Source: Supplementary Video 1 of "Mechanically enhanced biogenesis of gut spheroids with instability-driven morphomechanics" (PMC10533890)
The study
The authors turn human pluripotent stem cells into definitive endoderm, replate these cells at high density on day 4 onto small adhesive micropatterns, and steer them towards posterior foregut (the presumptive stomach region). They study how the tissue changes shape and which mechanical factors matter.

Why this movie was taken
It is part of the basic description of the micropattern culture, with no inhibitor treatment described. It is a 3D reconstruction of confocal time-lapse images from day 6 to day 7. The cells are described as H1 human embryonic stem cells carrying H2B-mCherry, which marks nuclei (red). Surfaces and outlines are drawn around tissue; the paper does not explain their colours. The matching figure used 200 µm circular patterns, probably the same here. Images were taken every 30 min; the printed clock runs from 0 to 13 h. The file has more frames than this interval would give, so some may be interpolated or show view changes (not stated). Single panel; scale bar 60 µm.

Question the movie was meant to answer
How do the shape and arrangement of posterior foregut tissue on a micropattern change between day 6 and day 7?

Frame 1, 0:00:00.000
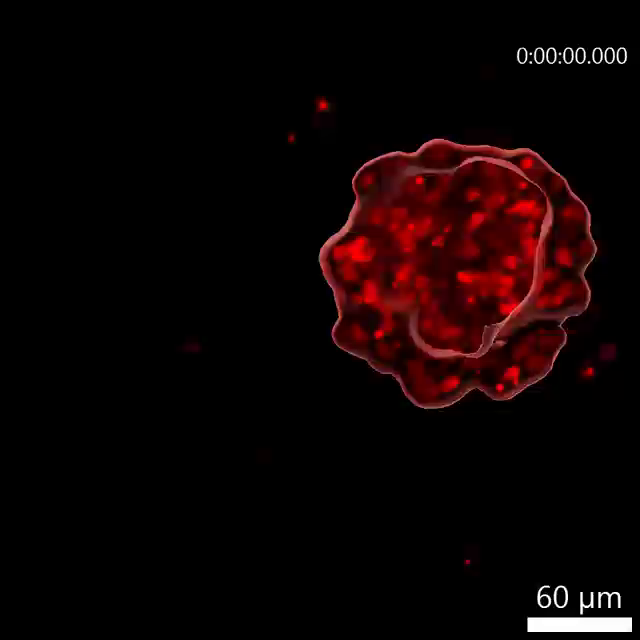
Human endoderm derived from embryonic stem cells is being patterned here into posterior foregut, the presumptive stomach, while a small adhesive disc sets how far it can spread. Each cell carries H2B-mCherry, so the signal reports chromatin, and membranes, junctions and matrix are invisible. In other gut endoderm cultures, WNT, FGF and retinoic acid signals with BMP inhibition give posterior foregut identity. Cadherin junctions there link the cells' actomyosin into one contractile sheet. Crowding, contraction and adhesion to the substrate then compete, and a confined sheet may thicken, fold or round up towards a spheroid. The movie asks which shape this tissue takes between days 6 and 7, without any inhibitor described.

At the start, the cells already form one cohesive, densely packed colony about 155–160 µm across, smaller than a 200 µm disc if that was the pattern used. The tissue may therefore have begun pulling inward, though incomplete coverage would look the same. Its lobed margin suggests groups of cells bulging or held unevenly at the edge. A second contour, roughly 80 by 115 µm, lies off-centre within it, probably marking a raised or folded region. Nuclear signal fills that area, so this view does not establish an empty lumen.

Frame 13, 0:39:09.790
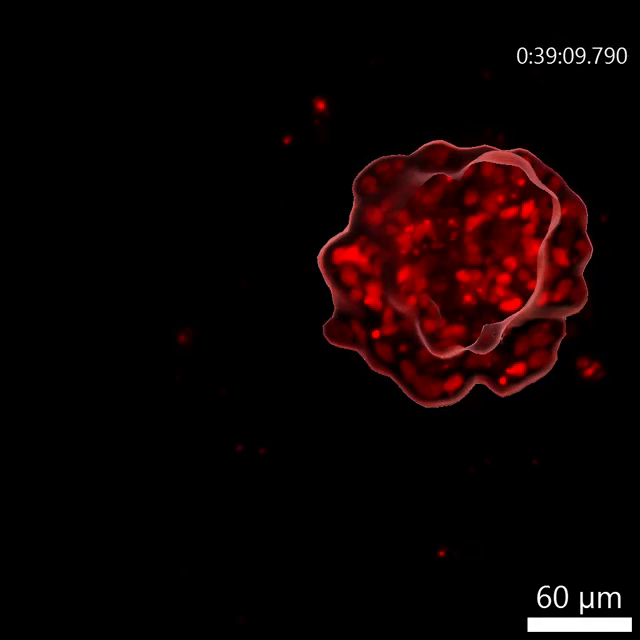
The endoderm sheet is holding its overall spread while its cells rearrange locally, so any inward pull is still roughly balanced by attachment to the adhesive disc. The colony remains about 155 µm across, and many bright nuclei, including the cluster at its left edge, stay nearly in place. There is no bulk flow or wholesale rounding up yet.

The margin remodels unevenly: the lower-left lobe bulges outward by about 6 µm, while the right edge draws in only slightly. The inner contour moves about 5 µm toward the upper-right rim, and its band there broadens. If it traces a raised or folded region, the upper tissue is probably shifting over a more firmly held base, perhaps through uneven actomyosin tension, but a redrawn surface could look similar. These changes appear together in one jump, because the tissue is sampled only about every 20 min on the printed clock, so their true speed is unknown.

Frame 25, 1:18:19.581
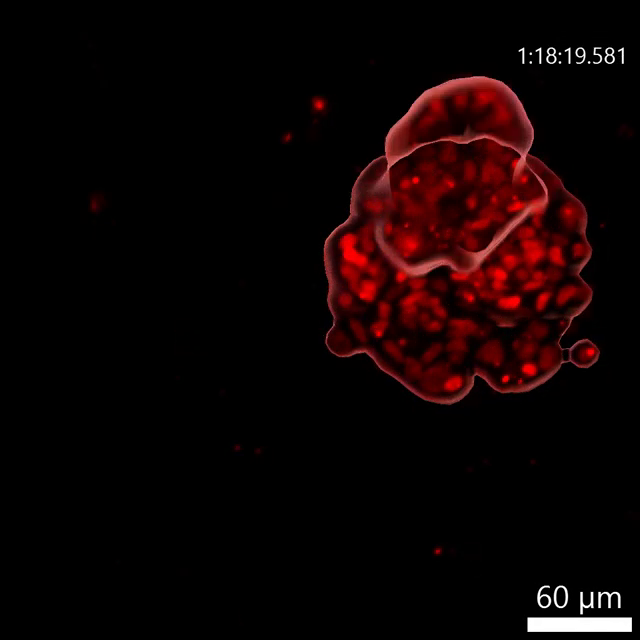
The upper endoderm is now shifting sideways over an anchored base, the first large shape change. A nucleus-filled dome about 85 µm wide juts roughly 35 µm past one margin, while the basal outline stays nearly fixed. The inner contour's opposite edge retreats about 45 µm the same way, leaving the nuclei there uncovered. Debris around the colony barely moves, so a rotated view is unlikely. This strengthens the raised-region reading, although the contour could be where the tissue leaves the imaged depth.

The overhang appears in two sampled steps, the second larger. Division adds cells too slowly to explain this, so existing cells are probably being redistributed. Uneven actomyosin contraction might tip or fold the tissue where upper cells lack substrate anchorage; loss of adhesion along one side could do the same, but neither is visible here.

The small body now outlined beside the colony was already there, so it is not newly shed.

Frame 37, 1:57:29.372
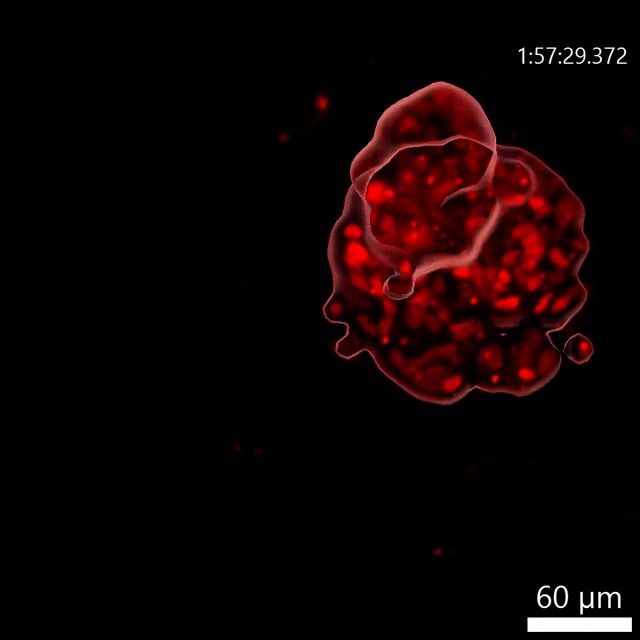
The raised endoderm now swings sideways instead of leaning further out, as if the upper tissue pivots on a base that stays attached. Where the dome crosses the colony margin it keeps its width of about 82 µm, and its reach is roughly unchanged, but its outer half tapers from about 77 to 65 µm. The apex shifts about 20 µm along the margin, with the leading flank moving less than the trailing one. This uncovers basal tissue on the side it leaves, while the far basal edge hardly moves. Nuclei in the overhang travel about 20 µm together in the second of two sampled steps, while nuclei beneath the dome's rear stay put, so tension or attachment around the dome probably changed within about 20 min. The cells causing it cannot be identified from chromatin alone, and loosely held upper tissue drifting in the medium could look similar.

A cell-sized bulge, now about 17 µm across, grows from the inner rim, and the basal margin becomes more notched. These may be cells rounding up or loosening from neighbours, but the neighbouring satellite body's outline vanishes and returns while its nucleus persists, so such fine contours are weak evidence.

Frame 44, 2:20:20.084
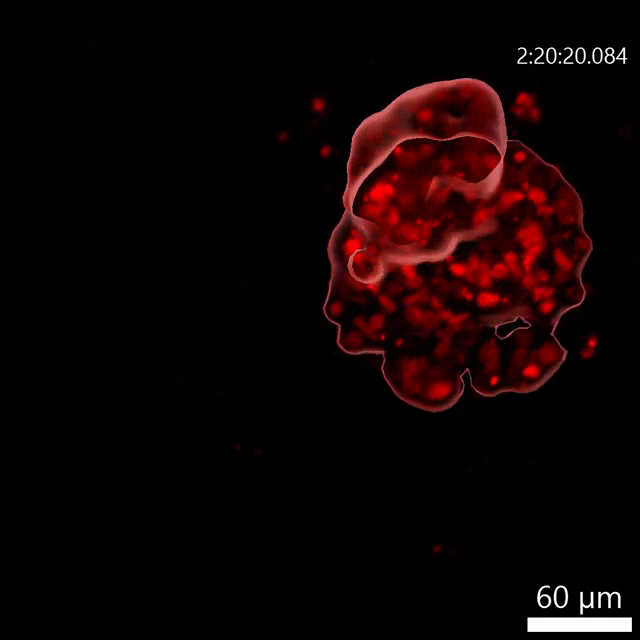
The raised endoderm turns and changes shape over a base that stays attached. The dome first reaches about 6 µm further out and leans one way, then its outer part swings back: its apex moves about 20 µm and overhanging nuclei about 15 µm. It ends broader, at about 90 µm, with a flatter top. Its rear behaves differently. The rim bulge keeps moving the way it was going, about 20 µm over the two steps, so in the second step front and rear travel in opposite directions. That fits upper tissue twisting about a held region between them better than simple drift to and fro, although tension and drift could both turn it and actomyosin remains unseen. The bulge's persistence makes it more likely real. The contour beside it now opens on one flank, perhaps where dome and base are continuous.

Opposite the dome, the basal margin deepens into a cleft and a gap about 20 µm long opens nearby, while the side edges hardly move. Cells there may be separating under tension, although the gap lies where nuclei were already sparse.

A cluster of small chromatin bodies appears beside the dome, probably shed or dying cells, but their origin was not captured.

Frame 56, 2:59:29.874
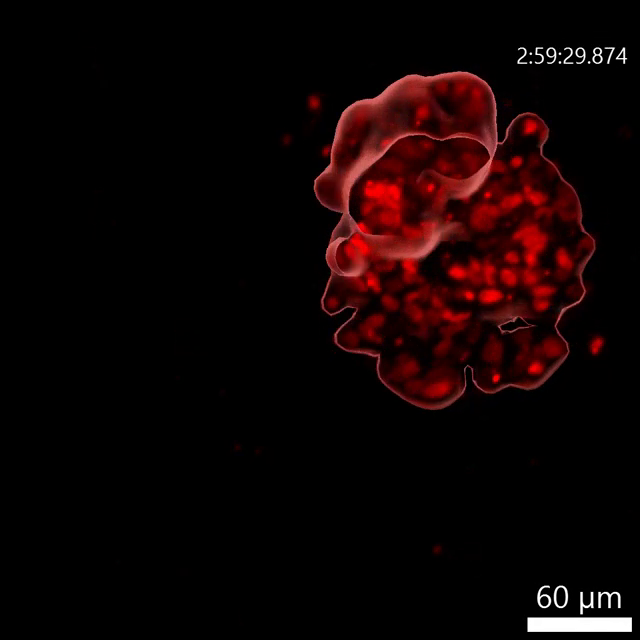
The endoderm is loosening locally at its edges while most of its base stays anchored. In a single sampled step, the dome moves several micrometres outward and toward one flank, and its smooth cap becomes lobed, with a new bulge about 16 µm wide on that flank. The rim bulge moves about 11 µm the same way, so the upper tissue is again displaced as a connected unit. The lobes could be cells rounding up, or uneven tension drawing in the tissue between them, but membranes and actomyosin are unseen.

A new notch cuts about 15 µm into the basal margin below the rim bulge, perhaps where cells are separating or detaching locally. The older cleft and gap persist without clear growth, so the base is not tearing steadily.

On the dome's other side, a nucleus-containing knob about 22 µm wide joins the margin just where the small chromatin cluster disappears. My reading of that cluster as shed or dying cells is therefore less secure: it may have been attached tissue, or a cell bulging out while debris drifted away.

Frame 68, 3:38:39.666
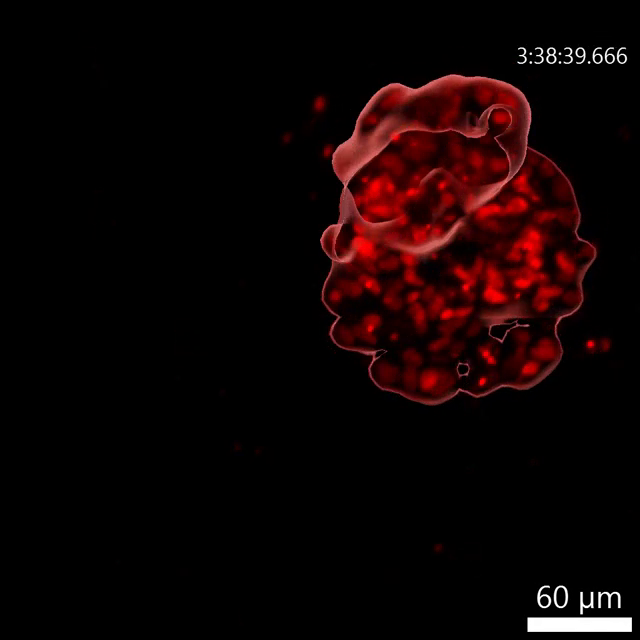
The raised endoderm keeps rocking over an anchored base, while some gaps between basal cells close. The dome first stretches about 11 µm further out and swings toward the flank that carried the knob. By the next sampled step it has sunk back to its former reach and spread to about 113 µm wide, side lobes included. Another reversal argues against steady outgrowth. Drift of loosely held tissue or fluctuating actomyosin tension fits better, but the movie cannot separate them.

The knob vanishes from the margin as the dome moves over it. A nucleus in a rounded pocket of the dome's rim may be the same cell, but sampling only about every 20 min leaves this uncertain.

The notch below the rim bulge largely fills in. The cleft opposite the dome then closes at its mouth, leaving a small enclosed hole about 7 µm wide. Neighbouring cells have probably spread or re-formed contacts there, so my suggestion of separation under tension now looks at most transient, although the larger gap nearby persists.

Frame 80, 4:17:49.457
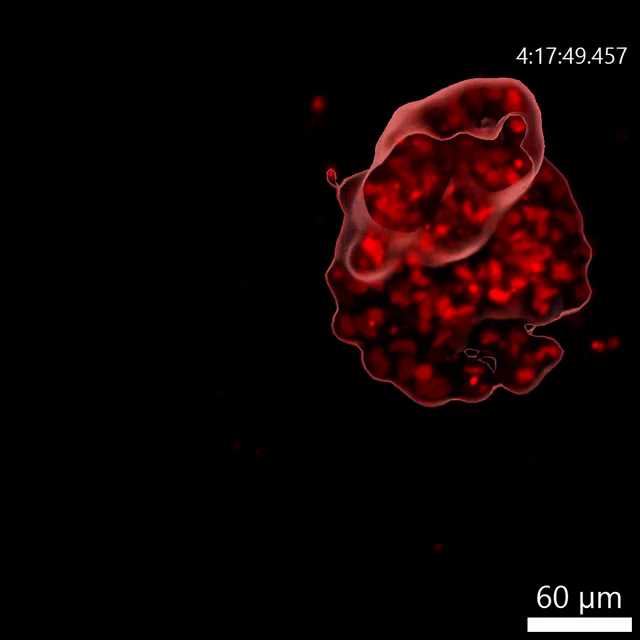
The raised endoderm is gathering back over its base while the base splits locally at the opposite side. The dome first sinks about 7 µm, then regains nearly its former reach, having shifted about 15 µm along the margin. It narrows to about 95 µm as the lobed flank withdraws, uncovering anchored basal tissue. The bulge on that flank moves inward and becomes a nucleus-filled extension of the dome, so it was probably part of the raised tissue. Contraction could pull these parts together, as could drift of loosely held tissue.

The small hole and left-hand notch close, but in the second sampled step a cleft at least 20 µm deep cuts inward from the margin near the persistent gap, partly isolating a basal lobe. The gap has probably opened to the outside, so I was too quick to call separation transient. Tension or weakened adhesion could explain it.

A chromatin-containing speck, about 5 µm wide, now hangs from the uncovered edge, perhaps debris or a dying cell.

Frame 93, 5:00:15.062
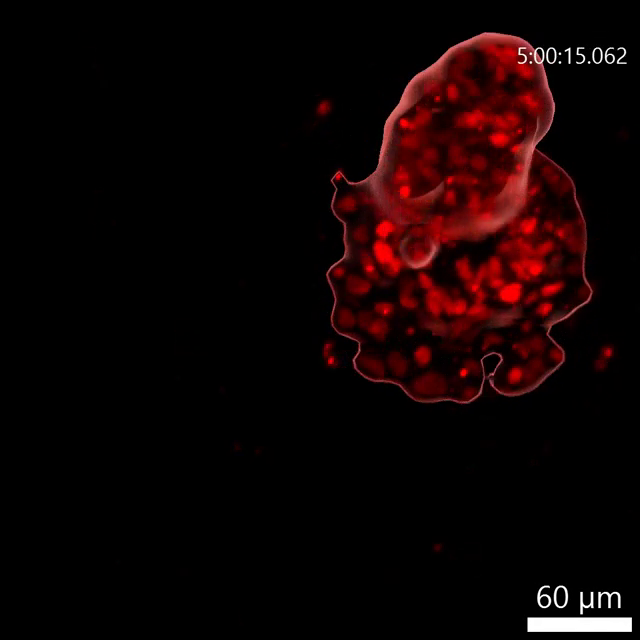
The raised endoderm is now lengthening away from its anchored base rather than gathering over it, as I read the previous interval. The dome's apex advances about 26 µm, mostly in the first and third sampled steps, while its rear edge withdraws and exposes a nucleus-poor zone in the base. Tissue is probably being redistributed outward. Nuclei in the overhang also become brighter and sharper, almost to the apex, as the inner contour disappears. The outer dome has therefore probably come to lie at a better-imaged depth, so part of the apparent lengthening may be tissue tipping into view.

The dome's rear extension shrinks to a finger, then gives way to a separate, rounded 20 µm contour, perhaps one or a few cells loosening from it.

The base frays and reseals. The right-hand cleft mostly closes, but a small hole appears near the lower margin and is followed there by a keyhole cleft about 26 µm deep. On the lower left, a nucleus-bearing finger extends; in the last step it is gone and small chromatin bodies lie just outside, so a cell has probably detached, possibly dying.

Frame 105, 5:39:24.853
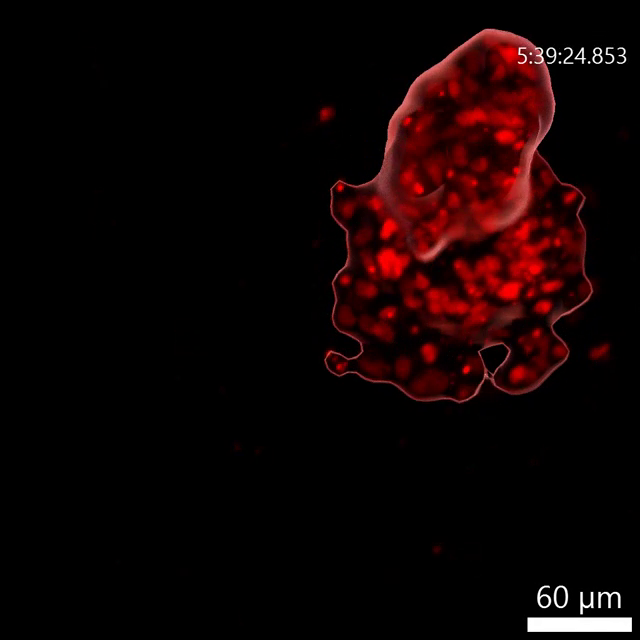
The raised endoderm pauses its outward extension and reconnects with its rear outgrowth, while the base keeps loosening at its rim. The dome's apex advances only about 2 µm, and all the visible change falls in one sampled step. The separate rounded contour gives way to a tapered, nucleus-containing extension of the dome, so it was probably connected tissue dipping in and out of the drawn surface rather than cells coming loose.

On the lower left, a nucleus-bearing finger returns and encloses the spot where the small chromatin bodies lay. My conclusion that a cell had detached there was premature; a thin tether may have been missed by the outline.

The keyhole cleft narrows to a pinch at the margin while its inner space widens from about 11 to 18 µm. Basal cells may be bridging the mouth while tension pulls the tissue behind it apart. The margin beside the dome's right flank also draws in by several micrometres, leaving a nucleus in a pointed corner, perhaps still held by adhesion as its neighbours retract.

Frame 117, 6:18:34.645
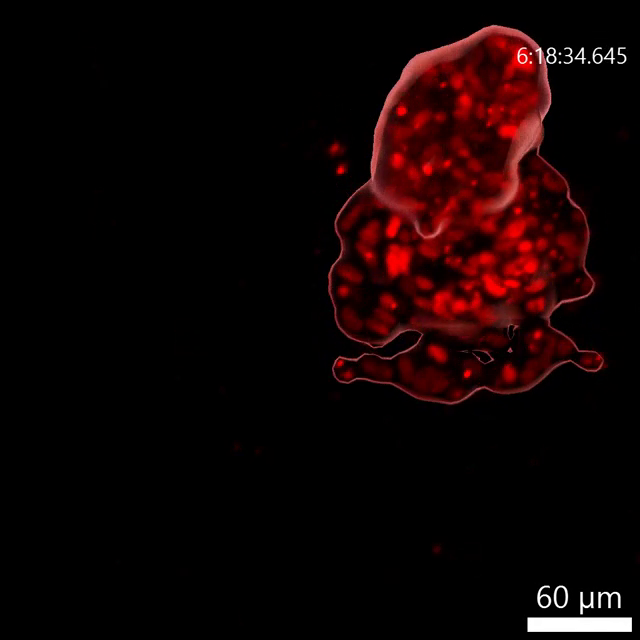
The base is now dividing along a line opposite the dome, leaving a strip of basal cells about 155 µm wide only partly joined to the rest. In the first sampled step, a cleft about 30 µm deep cuts in from the left and the keyhole reopens to the outside. In the second, cells seal its mouth, but small holes remain along the same line. The inner tissue may be pulling away from cells still gripping the disc, although chromatin cannot show the forces. A nearby satellite nucleus becomes linked to the strip's right end, perhaps by a cell bridge the surface had missed.

The dome's rear withdraws about 13 µm and its left flank widens by about 8 µm, while its apex barely advances, so the raised tissue is shifting off the base more than lengthening.

At the left shoulder, a nucleus-bearing knob narrows to a stalk, then its chromatin lies just outside a smoothed margin. That suggests shedding, possibly of a dying cell, but earlier apparent detachments reversed.

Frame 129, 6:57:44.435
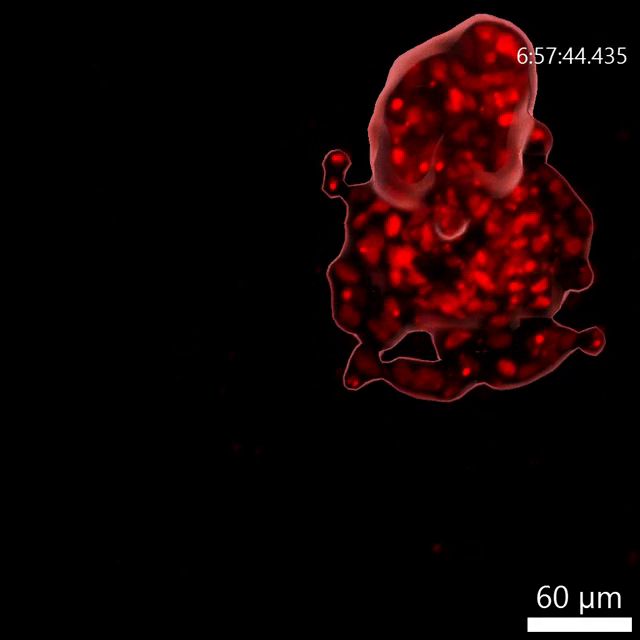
The basal strip is being rejoined to the colony, so I was too quick to say the base was dividing. In the first sampled step, cells bridge the left cleft's mouth. In the second, the small holes to its right close while the trapped space grows to about 34 by 17 µm. Cells are probably re-forming contacts along parts of the line while tension or local retraction keeps the remaining gap open.

The dome's apex advances only about 6 µm, but its right flank draws in by roughly 8 µm, so the raised tissue leans left again. A nucleus-bearing bulge appears beside that flank, perhaps a basal cell uncovered by the shift. A crease runs into the dome's rear, and the former finger becomes a separate rounded contour. The surface may be folding there, though this contour has reconnected before.

The chromatin I suggested was shed at the left shoulder now lies in a narrow, tethered outgrowth, so shedding again looks premature.

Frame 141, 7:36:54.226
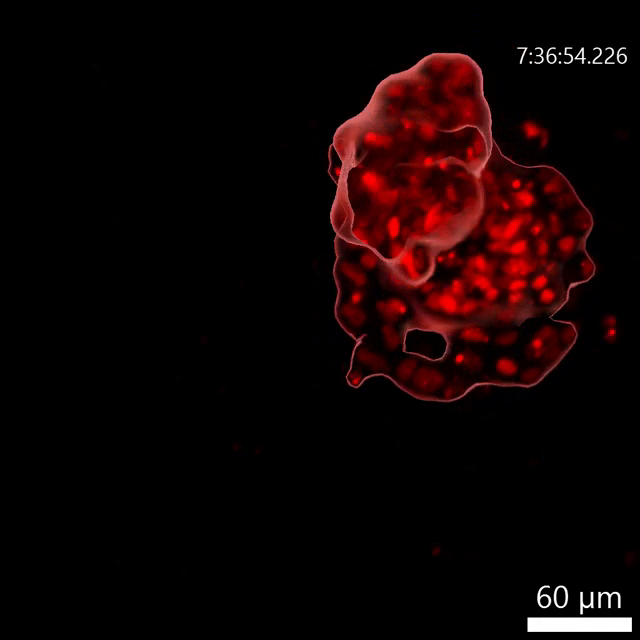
The raised endoderm swings back over its anchored base, reversing the earlier shift off it. In two sampled steps its apex retreats about 22 µm and moves about 17 µm leftward along the margin, while its rear spreads over basal cells. The right and lower basal edges barely move, so attachment there still holds. The separate rear contour rejoins the dome as a stalked, nucleus-containing bulge, again suggesting continuous tissue.

In the second step the dome becomes lobed, with a deep crease between its apical part and rear. It may be buckling or folding as it tips back, through uneven tension or loose tissue settling. Its apical nuclei also look dimmer and blurrier, so they may now lie at a different depth.

The trapped basal gap shortens from about 34 to 24 µm as tissue fills its left end. Chromatin from the bulge beside the dome and from the strip's right tip now lies outside smoothed margins, perhaps in detached cells, though fine tethers have been missed before.

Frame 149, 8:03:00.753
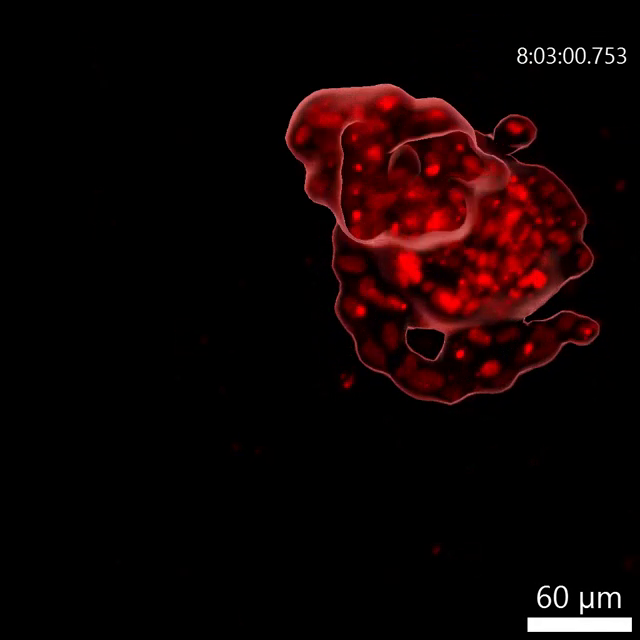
The raised endoderm swings leftward and flattens over an attached base. In the first sampled step its apex travels about 30 µm along the margin at unchanged reach, while the deep crease opens out and the rear bulge merges smoothly, so that buckling was temporary. In the second, the apex sinks about 18 µm and the dome spreads to roughly 125 µm, with its left lobe overhanging the base by about 25 µm. A rounded inner contour could be a new fold or small pocket, but chromatin cannot show a lumen. Loose tissue tipping over or uneven contraction would both fit.

The base separates again near its right end: a tiny hole appears, then the cleft reaches about 16 µm deeper, probably by joining it. The trapped gap hardly changes.

The supposedly detached chromatin beside the dome and at the strip's tip is again enclosed in tethered outgrowths, so those detachments were premature. Chromatin at the lower left now lies outside a smoothed margin, possibly shed.

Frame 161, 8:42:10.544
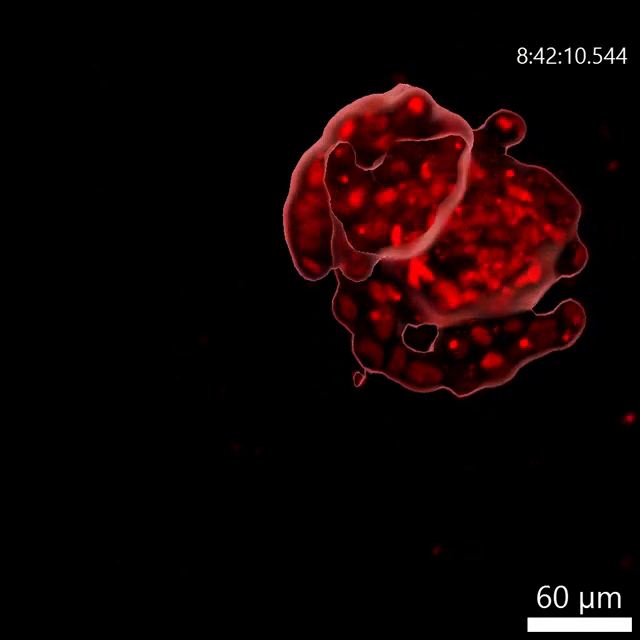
The raised endoderm keeps tipping leftward, then rounds up and drapes down the side of its attached base. In the first sampled step the left lobe reaches about 7 µm further out and the right-hand bulge is drawn in. In the second, a nucleus-filled crescent sweeps roughly 35 µm down the left flank while the cap smooths and narrows from about 128 to 108 µm, with its outward reach nearly unchanged. Leftward movement has now persisted across several samples, so this looks less like random rocking. Contraction could round the tissue as it tips, but loose tissue slumping would look similar.

The inner pocket shrinks, then merges with the rim as a notch, so it was more likely a fold than a closed cavity.

At the base, the left edge holds, but the right-hand strip tip shortens by about 8 µm and the lower margin draws in about 5 µm, suggesting modest inward retraction. The trapped gap persists. The lower-left chromatin is now outlined almost touching the margin, so shedding remains unproven.

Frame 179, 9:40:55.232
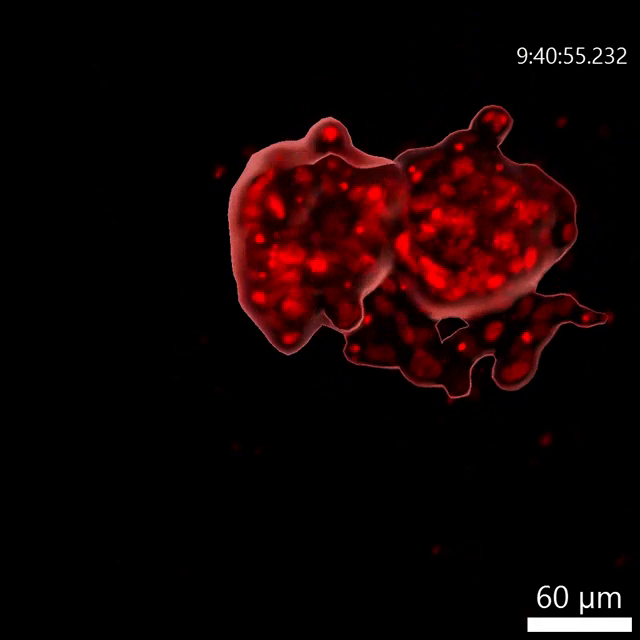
The raised endoderm topples left and settles beside the tissue it had overhung, giving the colony two nucleus-packed lobes with a furrow between them. In the first sampled step its cap narrows and its left flank slides down. In the second it surges about 26 µm outward as the overhang's inner contour disappears, and in the third it gains only about 6 µm. Leftward travel over several hours makes reversible rocking an incomplete description. Uneven contraction or weakened attachment could drive it; so could slumping of poorly anchored tissue.

The right lobe has a curved lower rim and dense nuclei, so much of what I called the base is probably thickened tissue, with only the lower strip lying flat. The left lobe's nucleus-poor centre need not be a lumen.

Along the strip, the trapped gap shrinks, reopens and shrinks again, while a new notch deepens to about 22 µm and the right tip draws out to a point. Some cells probably still grip the substrate while others retract.

